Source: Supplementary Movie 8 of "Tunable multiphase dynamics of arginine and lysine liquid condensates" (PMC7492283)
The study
The authors work in vitro, without cells. They mix positively charged homopolymers, poly-L-lysine (polyK) or poly-L-arginine (polyR), with uridine nucleotides or poly-uridine RNA to form liquid droplets, and compare how the two polymers behave alone and together.

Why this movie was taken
It is one of a series in which polyR is added to ready-made polyK–UTP droplets at different UTP concentrations; here UTP is 4 mM. PolyK (15–30 kDa, 10% FITC-labelled, shown green) and UTP droplets settled for 2 h, then an equal amount of polyR50 (50 residues, about 1% labelled with Dylight594, false-coloured purple/magenta) was added during recording. UTP is unlabelled. Single merged two-colour panel, spinning disk confocal, about 1 s per frame. The printed clock runs from 0 to 199 s; 0 s is the first frame in which polyR emission was detected. Scale bar 20 µm.

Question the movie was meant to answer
After polyR is added at this UTP concentration, where are the two labelled polymers over time, and what happens to the droplets, if anything?

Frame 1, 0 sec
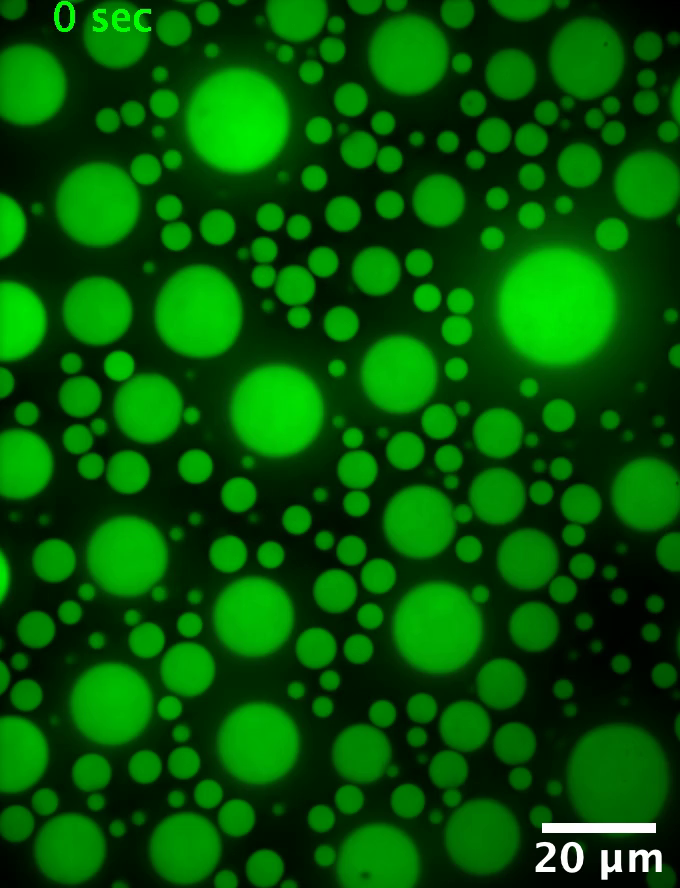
These are cell-free condensates, formed when the lysine chains of polyK, each carrying many positive charges, are bridged by the negatively charged phosphates of UTP. Many weak, reversible contacts separate a polymer-rich liquid from a dilute solution, a minimal model of how charged peptides and nucleotides can build membraneless compartments.

After two hours of settling, FITC-polyK is concentrated in the droplets and scarce in the solution between them. Smooth round outlines, from about 2 to 20 µm across, fit a liquid shaped by surface tension, and the wide size range probably reflects earlier fusion and growth. Each interior is nearly uniform, so polyK forms a single phase with no visible core, shell or vacuoles. The brighter large droplets need not be richer in polyK, because thicker droplets add out-of-focus light.

The experiment now adds polyR, whose guanidinium groups generally bind phosphates and nucleobases more strongly than lysine's amines do. UTP is shared and limited, so polyR could mix in, form its own phase beside polyK, or take UTP and dissolve the polyK droplets. Clock zero marks its first detection, but no polyR enrichment is visible in or around the droplets, which still look intact: this is effectively the starting state.

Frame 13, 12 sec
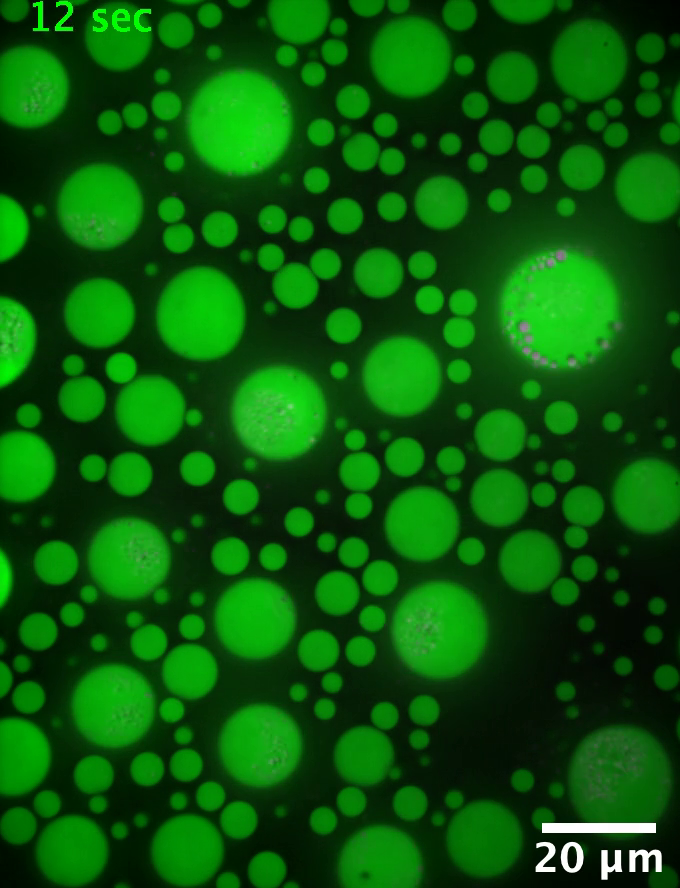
PolyR has begun to separate into its own phase at the polyK droplets. At 8 s it appears as fine beads around the rim of the largest droplet; by 12 s these are fewer and larger, suggesting liquid beads merging. PolyR is probably capturing UTP where it meets the UTP-rich condensate, since arginine's guanidinium group generally binds phosphate and base more strongly than lysine. Several beads look poor in FITC-polyK, which argues against simple mixing.

Other large droplets now show patchy speckles, while most small ones remain uniform. Taller droplets probably meet incoming polyR first. The patches could lie on curved upper surfaces or inside; one focal plane cannot decide.

Some polyK droplets beside two large ones have also vanished abruptly: three small ones next to the largest droplet between 2 and 3 s, and a group including several about 9 µm across at 10 s, when a blurred polyK body briefly flanked their large neighbour. Fusion is likely, perhaps helped by flow; such sudden local losses look unlike gradual dissolution. The second large droplet does widen, from about 15.5 to 16 µm, though less than full uptake would predict in one plane. Most polyK condensate persists.

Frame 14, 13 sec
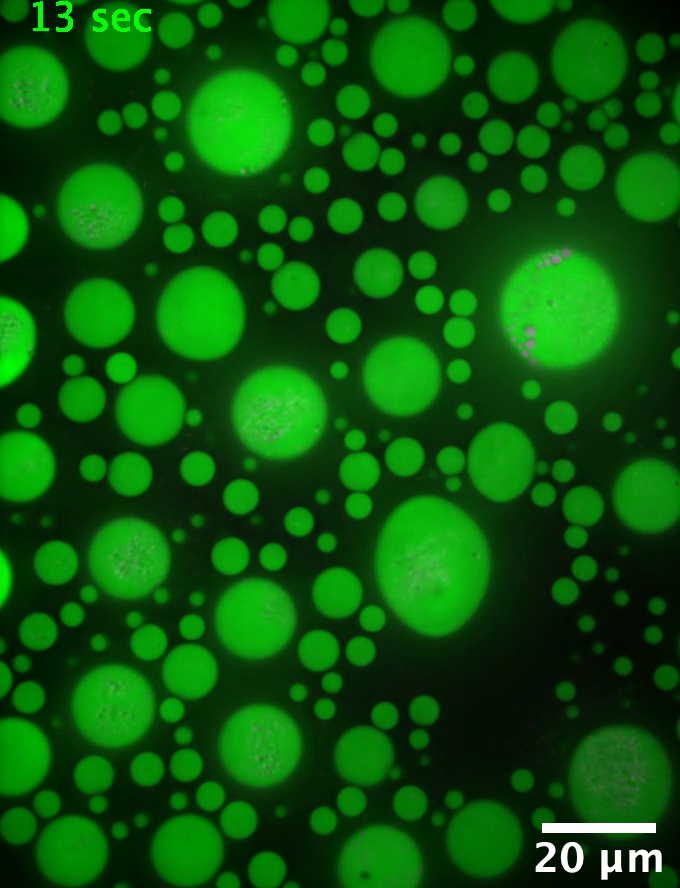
The polyK–UTP droplets are still liquid and coalescing while polyR enters. Within about 1 s, a large speckled droplet and its neighbour have become one oval body of about 24 by 20 µm. A third sizeable droplet and a few small ones nearby have also gone. The merged body is roughly large enough to have absorbed them, which supports the earlier reading of fusion rather than dissolution. Just above it, two medium droplets have likewise merged into an oval. Such quick joining means that polyR has not made a barrier to fusion. Neither body is round yet: surface tension has had only a second to act, or the edges may be held by the glass, so their shape does not give a viscosity. One merger probably pushed droplets into their neighbours, but flow from the addition could contribute.

The speckled patch has spread along the merged body's long axis, so polyR-associated material appears to be carried by the fusing liquid. On the largest droplet, most rim beads have left view, leaving two clusters; they may have merged or moved out of focus, so this need not mean polyR was lost. Faint speckling is now visible in more large droplets.

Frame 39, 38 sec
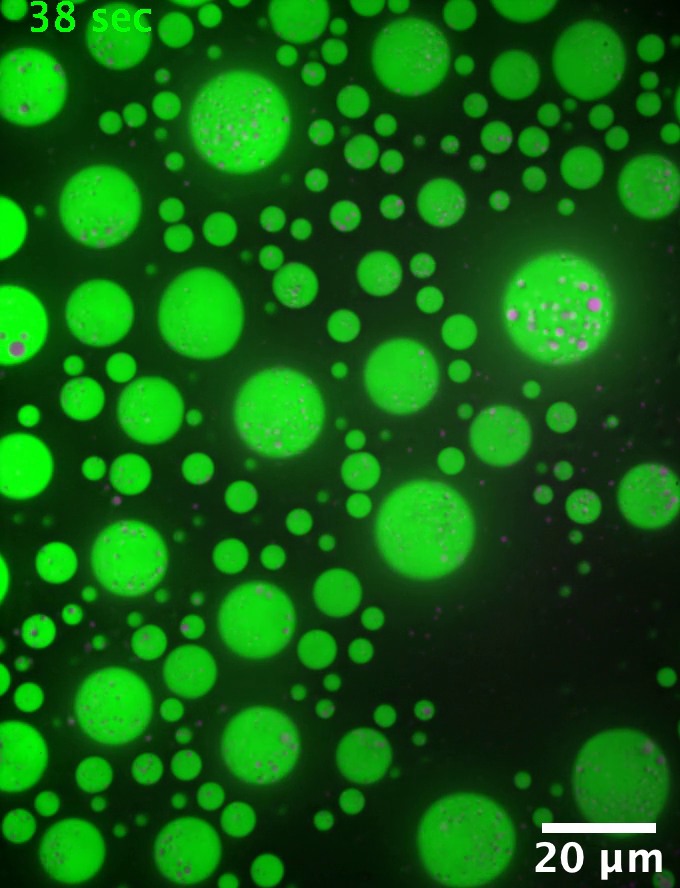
PolyR is now forming separate beads in nearly all the larger polyK droplets and many small ones. The speckle has coarsened into rounded, FITC-poor beads, up to about 3 µm across, so polyR–UTP probably forms a liquid immiscible with polyK–UTP. Beads in the largest droplet leave and re-enter view, so they likely move through the focal plane, probably merging as they do.

PolyK droplets are also starting to shrink. Larger ones across the field lose about 0.5 µm in diameter after 20 s, and a few small ones beside the cleared area fade in place, without touching a neighbour, while polyR specks appear in the surrounding solution. Fusion explained earlier losses, but this looks like polyR taking the UTP that holds polyK together; small droplets have least to lose. Many shrinking droplets also brighten, so contraction into a denser polyK phase may contribute.

Fusion continues, but both merged ovals relaxed oddly: they kept their shape for several seconds, then rounded abruptly, the smaller at 20 s and the larger between about 28 and 31 s, as its area in view fell. Their edges were perhaps pinned to the glass and released, so their shape says little about viscosity.

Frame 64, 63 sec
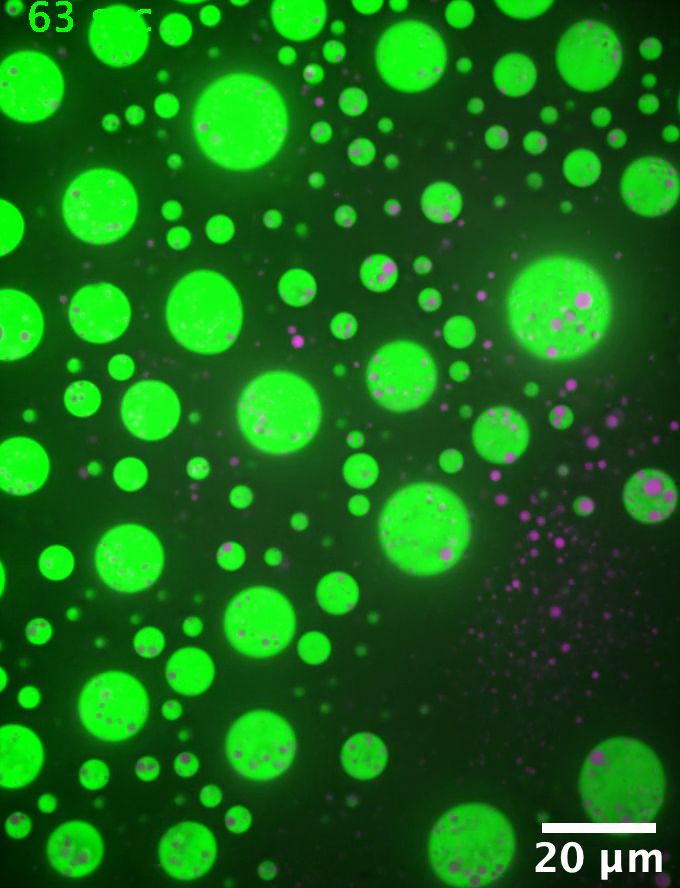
PolyR now condenses outside the polyK droplets as well as inside them, while the polyK phase shrinks across the field. From about 50 s, a swarm of FITC-poor polyR droplets builds up in the cleared area and among nearby droplets, many growing from specks to 1–2 µm. As the cleared area held almost no polyK droplets, polyR probably nucleates with UTP in solution, though settling or drift could add some.

PolyK droplets shrink in place, with no obvious fusion. Many large and medium ones lose roughly 1 µm in diameter, and about half of the small ones, up to 4 µm across, have largely faded, the tiniest first. This fits polyR depleting UTP, so that polyK leaves at the droplet surface. The FITC background rises by about a third, agreeing with release. Surviving droplets brighten even beyond this background, however, so part of their shrinkage may be contraction into a denser phase; a change in FITC emission could also add to the brightening.

Inside droplets, polyR beads coarsen to 3–4 µm in one shrinking droplet at the field's edge, keeping distinct boundaries: the two phases still do not mix.

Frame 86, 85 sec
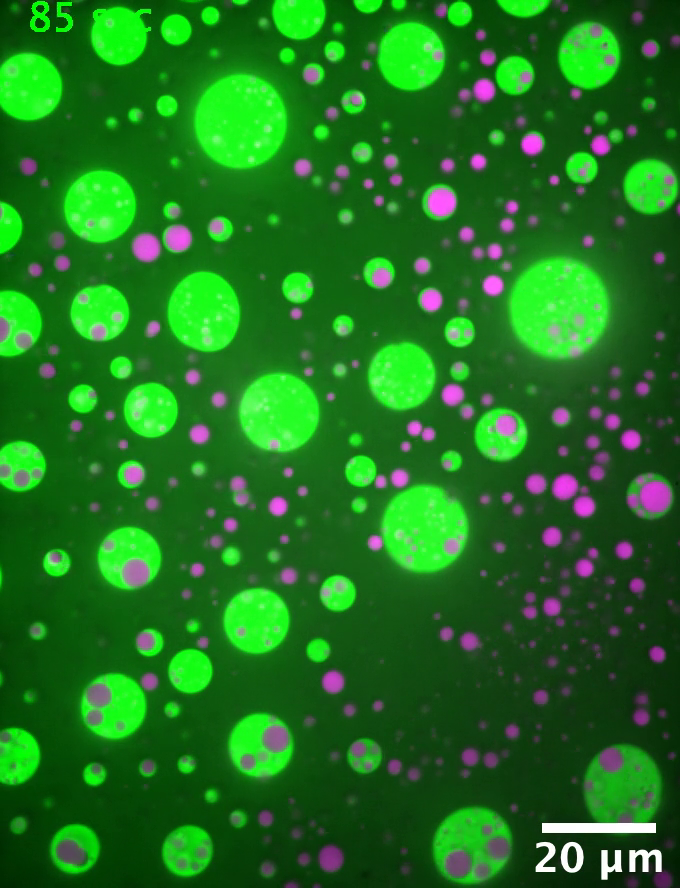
PolyR has become the second major condensed phase, and polyK is giving way to it. PolyR droplets up to about 4–5 µm now occupy the gaps across the field. Some appear within 3–4 s at 3 µm or more, so settling or drift into the focal plane contributes, as well as growth in place.

PolyK droplets seem to take up polyR by capture as well as internal growth: several that were nearly uniform gain a large polyR bead within about 4 s. A few small ones are now polyR cores with a thin or partial polyK rim. Partial or complete wrapping without mixing suggests that polyK's interface with the solution costs less energy than polyR's.

Inside several larger droplets, scattered beads give way to one or two of 4–5 µm, probably by fusion and continued uptake. The biggest remain mostly finely speckled.

PolyK droplets keep shrinking, and only about one in seven of the original small ones still keeps much of its signal. The FITC background rises by more than a third again, strengthening the case that polyR captures UTP and releases polyK.

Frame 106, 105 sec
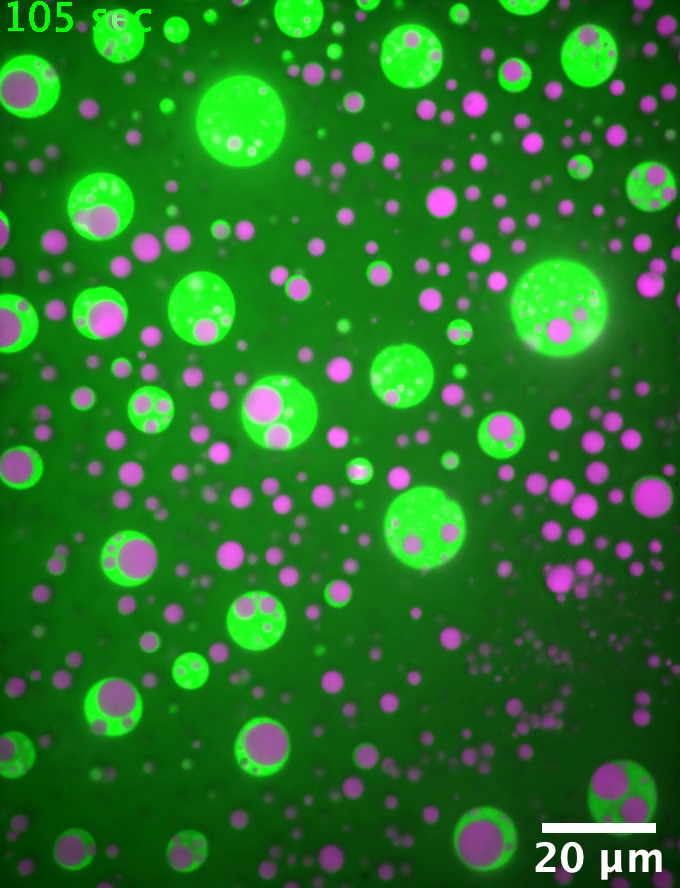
The polyK droplets are turning into shells around polyR cores, because polyR beads inside them fuse while polyK dissolves from outside. In one droplet at the field's edge, three beads still separate at 102 s form a single lopsided body at 103 s and a round core about 6 µm across at 104 s, so the polyR phase is itself a liquid that relaxes by surface tension within about a second. Several medium droplets now hold one core of about 5–8 µm. Some beads also emerge or enlarge within seconds without a visible merger, so movement into the focal plane or fusion above or below it probably contributes.

PolyK keeps retreating: medium droplets lose roughly 1 µm in diameter even as their cores grow, and nearly all the original small droplets have gone or become polyR with only a thin polyK rim. The biggest shrink least but now contain larger beads too. Background FITC rises further and polyR droplets outside multiply, which fits polyR capturing UTP and freeing polyK. Most cores remain at least partly wrapped rather than being expelled, supporting the inferred ranking of interfacial energies.

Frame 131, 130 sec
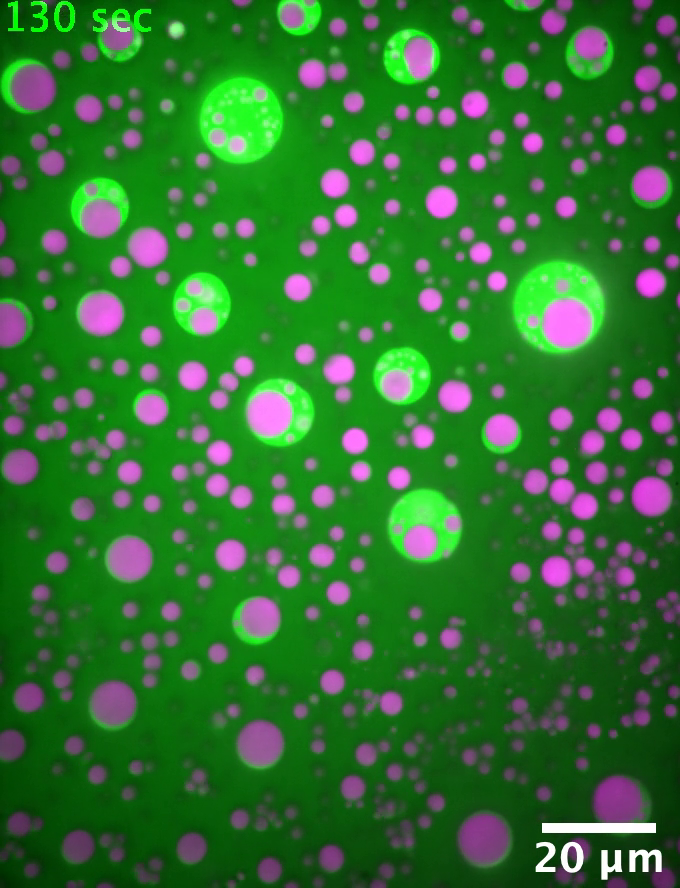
The polyK shells are now dissolving completely, leaving polyR droplets as the end state. In the lower field, shells about 10 µm across thin to a faint rim within about 25 s, exposing polyR bodies of about 8 µm. The cores even grow as satellite beads join them, so the loss is selective for polyK. The FITC background brightens only slightly more and levels off near 125 s, as less polyK remains to return to solution, with bleaching possibly masking some release.

The largest polyK droplets survive longest, probably because they hold more material per surface area. Inside one, a 7 µm polyR body comes into view beside a 5 µm core at 121 s; they join as a peanut shape at 122 s and are a nearly round core of 8–9 µm by 124 s. Two free polyR droplets also fuse, so this liquid coarsens outside polyK too.

Many remaining shells are one-sided crescents, and on the bare side the FITC edge is hardly brighter than around a free polyR droplet. My wrapping argument therefore needs tempering: polyK may only partly wet polyR, unless a film too thin to resolve covers the rest.

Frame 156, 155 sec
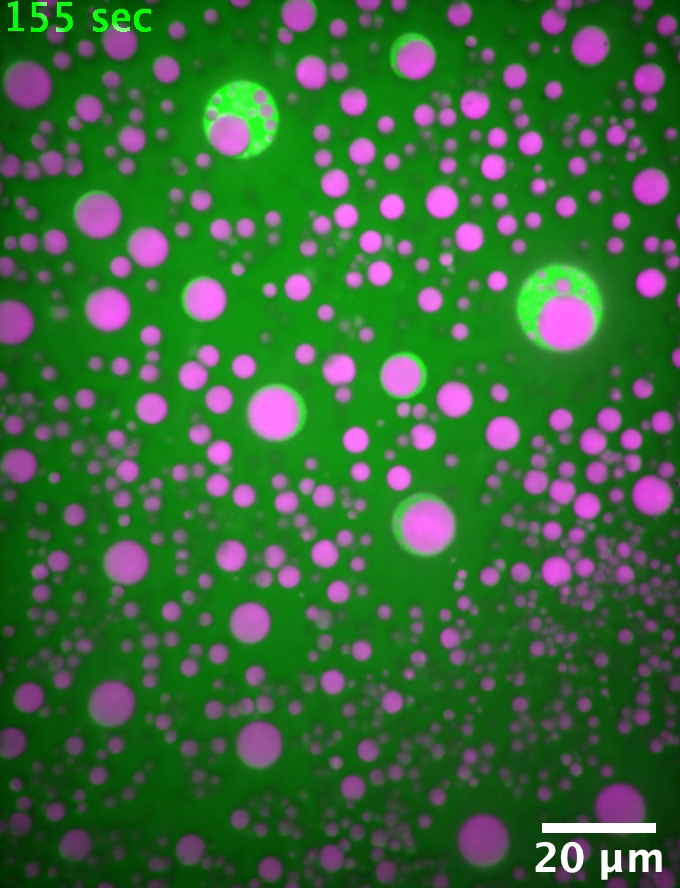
The polyK shells have now dissolved around most polyR cores. The same sequence repeats: polyR beads fuse inside, the polyK around them shrinks, and the remainder thins to a rim or one-sided crescent. In one droplet about 10 µm across, separate beads become a single core by 138 s, and by 155 s only a faint polyK rim surrounds roughly 7 µm of polyR. Shrinkage probably crowds the beads together and so speeds their fusion.

A larger droplet's core jumps from about 6 to 8–9 µm between 134 and 138 s. Its outline is elongated at 136 s and round again by 138 s, so another polyR body, probably from above or below the focal plane, has merged with it; gradual uptake would be slower and would not stretch the core. Shells at the top of the field disappear too.

Only the two largest droplets keep thick polyK; each loses about 1–2 µm in diameter while holding a large core and smaller beads. The exposed polyR persists and small polyR droplets multiply, consistent with UTP still being transferred from polyK to polyR. The FITC background has stopped rising and slips by a few per cent, as little polyK is left to release. The lopsided remnants again favour partial wetting, although some shells still encircle their core.

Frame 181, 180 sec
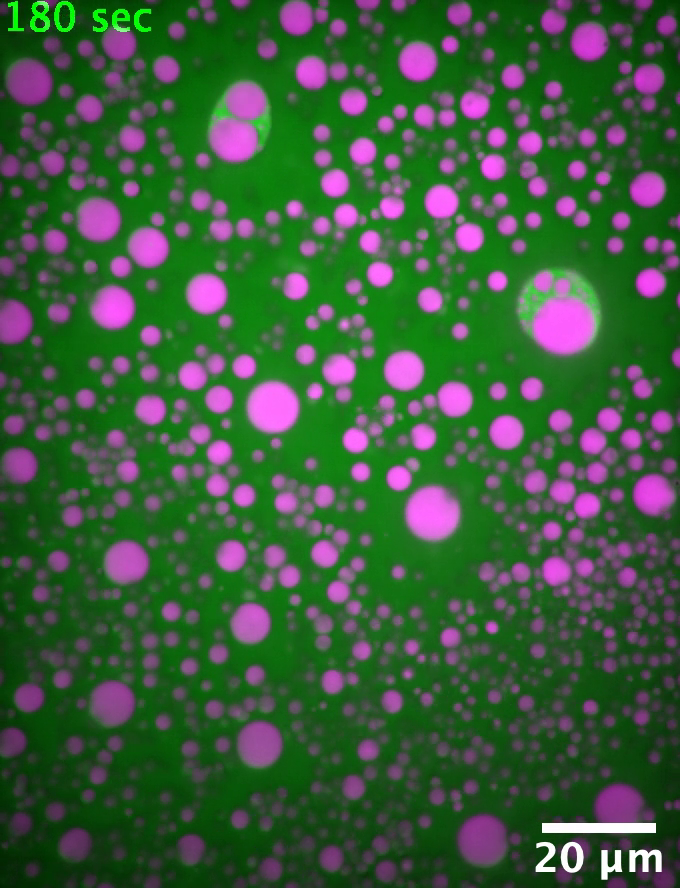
The polyK phase is now nearly gone, and the polyR it once enclosed remains as free liquid droplets. The last crescents on medium droplets thin and vanish, most by about 168 s, while their cores stay about the same size. This is selective loss of polyK, as expected if polyR holds the UTP.

Only two droplets still contain visible polyK, and its FITC signal has dimmed markedly, moving closer to that of the solution. Fine polyR beads inside probably displace some of it, though bleaching could add to the dimming. In the upper one, still nearly round at 175 s, two polyR bodies of about 7–8 µm stretch it into an oval by 180 s. PolyK, too scarce to enclose both, fills the space between and beside them, probably holding them together by capillarity. That favours partial wetting, though an unresolved film could remain. The other droplet barely shrinks, but its core grows to about 11 µm.

The FITC background falls by about a tenth, because little polyK remains to release while diffusion away from this plane and bleaching probably continue.

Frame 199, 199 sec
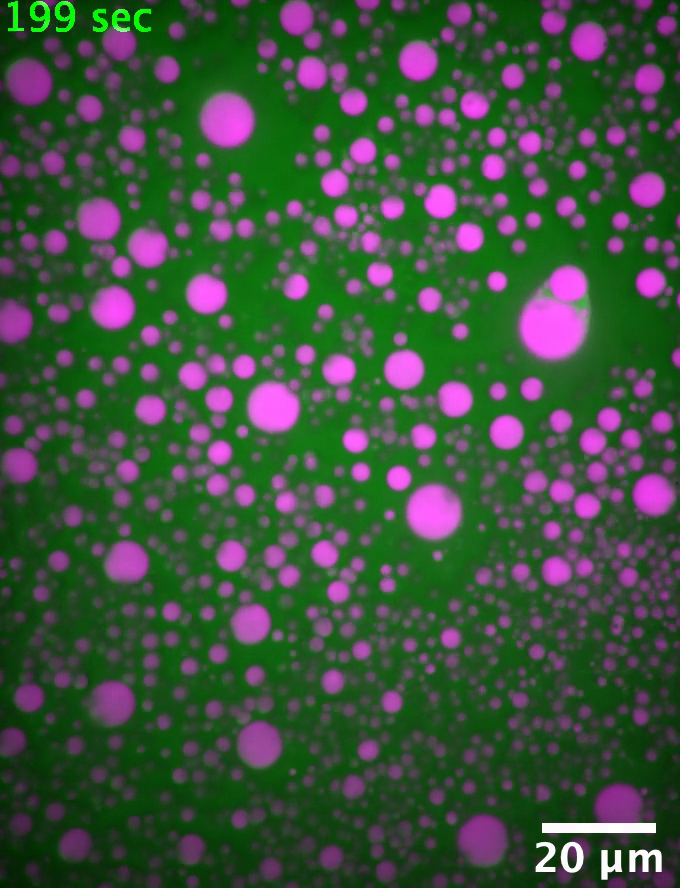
The exchange is almost complete: polyR forms the remaining condensed phase, except for a last wedge of polyK in one droplet. In the upper remnant, the polyK between two polyR bodies thins until they join at 186–187 s, and by 189 s the bodies are one sphere with a faint polyK rim, about 9.5 µm across once the rim has gone. That is close to their combined volume, so this is fusion. PolyK probably acted both as the capillary bridge drawing them together and as the barrier delaying contact.

The larger remnant follows the same path. A bead of about 5 µm joins its core at about 186 s, then another large polyR body comes into view as polyK recedes. By 199 s polyK fills only the cleft between bodies of about 11 and 6.5 µm, again as expected for partial wetting.

The larger free polyR droplets hardly change, while small ones still accumulate, and FITC-polyK is now mostly in solution. This supports polyR outcompeting polyK for UTP, though UTP is unlabelled. FITC inside free polyR droplets is slightly below that of the surrounding solution, so polyK is not enriched there; out-of-focus light prevents telling whether it is fully excluded.

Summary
Droplets in this cell-free system form because many weak contacts bridge cationic chains and UTP phosphates. At 0 s, polyK droplets are uniform and intact. Arriving polyR demixes as rim beads by 8–12 s, and beads occupy nearly all larger droplets by 38 s. Early local droplet losses, to about 30 s, are mostly fusion, possibly helped by flow from the addition.

Droplets then shrink in place. Small ones go first: about half have faded by 63 s and nearly all by 105 s. Background FITC rises to a plateau near 125 s, then slowly falls. From about 50 s polyR droplets also accumulate outside. Beads inside fuse and round up within a second or two, leaving polyR cores in thinning polyK shells (85–130 s). Most shells are gone by 155–168 s. The two largest remnants last longest: one becomes a single polyR sphere by 189 s, and the other keeps a polyK wedge at 199 s.

The likely driver is competition: arginine's guanidinium generally binds phosphate and base more strongly than lysine's amine, so polyR probably takes the UTP and polyK dissolves. In a related UTP–polylysine–R10 system, adding a longer arginine peptide likewise frees polylysine (PMC12232295).

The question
The movie answers the question clearly for location. PolyR condenses inside polyK droplets (12–38 s) and then also between them (63–85 s). The two polymers stay in distinct phases while polyK leaves (105–155 s). By 199 s polyR droplets are the condensed phase, and FITC-polyK is mostly in the surrounding solution; its signal inside polyR droplets is slightly below that of the solution. At 4 mM UTP, then, coexistence is transient and polyR replaces polyK.

The cause is answered only partly. UTP is unlabelled, so its transfer is inferred. The companion movie at 3 mM UTP shows the same exchange finishing sooner, by about 100 s, as expected if less UTP is available, though mixing may differ. At 15 mM, polyK droplets persist for 308 s, but no polyR enrichment is visible, so that movie cannot show competition. One plane cannot always separate growth from settling, and the last wedge was still present at the end.

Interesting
1. PolyK remnants form crescents and a cleft-filling wedge (130–199 s). PolyK probably only partly wets polyR and acts as a capillary bridge. I am fairly confident: the bare sides show almost no FITC edge, though a very thin film could be hidden. In the related R10 system the core is fully wrapped until a surface-active protein is added (PMC12232295), so wetting may shift here as polyK is depleted. Separate-channel, high-resolution z-stacks with contact angles would test this.

2. PolyR droplets appear both within and outside polyK, including in the nearly droplet-free cleared area. Free UTP may support independent nucleation. I am moderately confident, since settling or drift contributes. Fast volumetric imaging, or adding polyR to droplet-free supernatant, would separate these routes.

3. PolyK droplets brighten from about 20 s to at least 80 s, beyond the rise in background, while they shrink. Part of the early shrinkage could therefore be contraction into a denser polyK phase, or FITC emission could change, because fluorescein responds to its surroundings. Confidence is low: many droplets saturate the display from about 50 s, and out-of-focus light adds signal. Droplets at 15 mM UTP, where no polyR appears, only dim, so plain illumination does not cause it. Fluorescence-lifetime imaging, another polyK dye and a buffer-only addition would distinguish these.

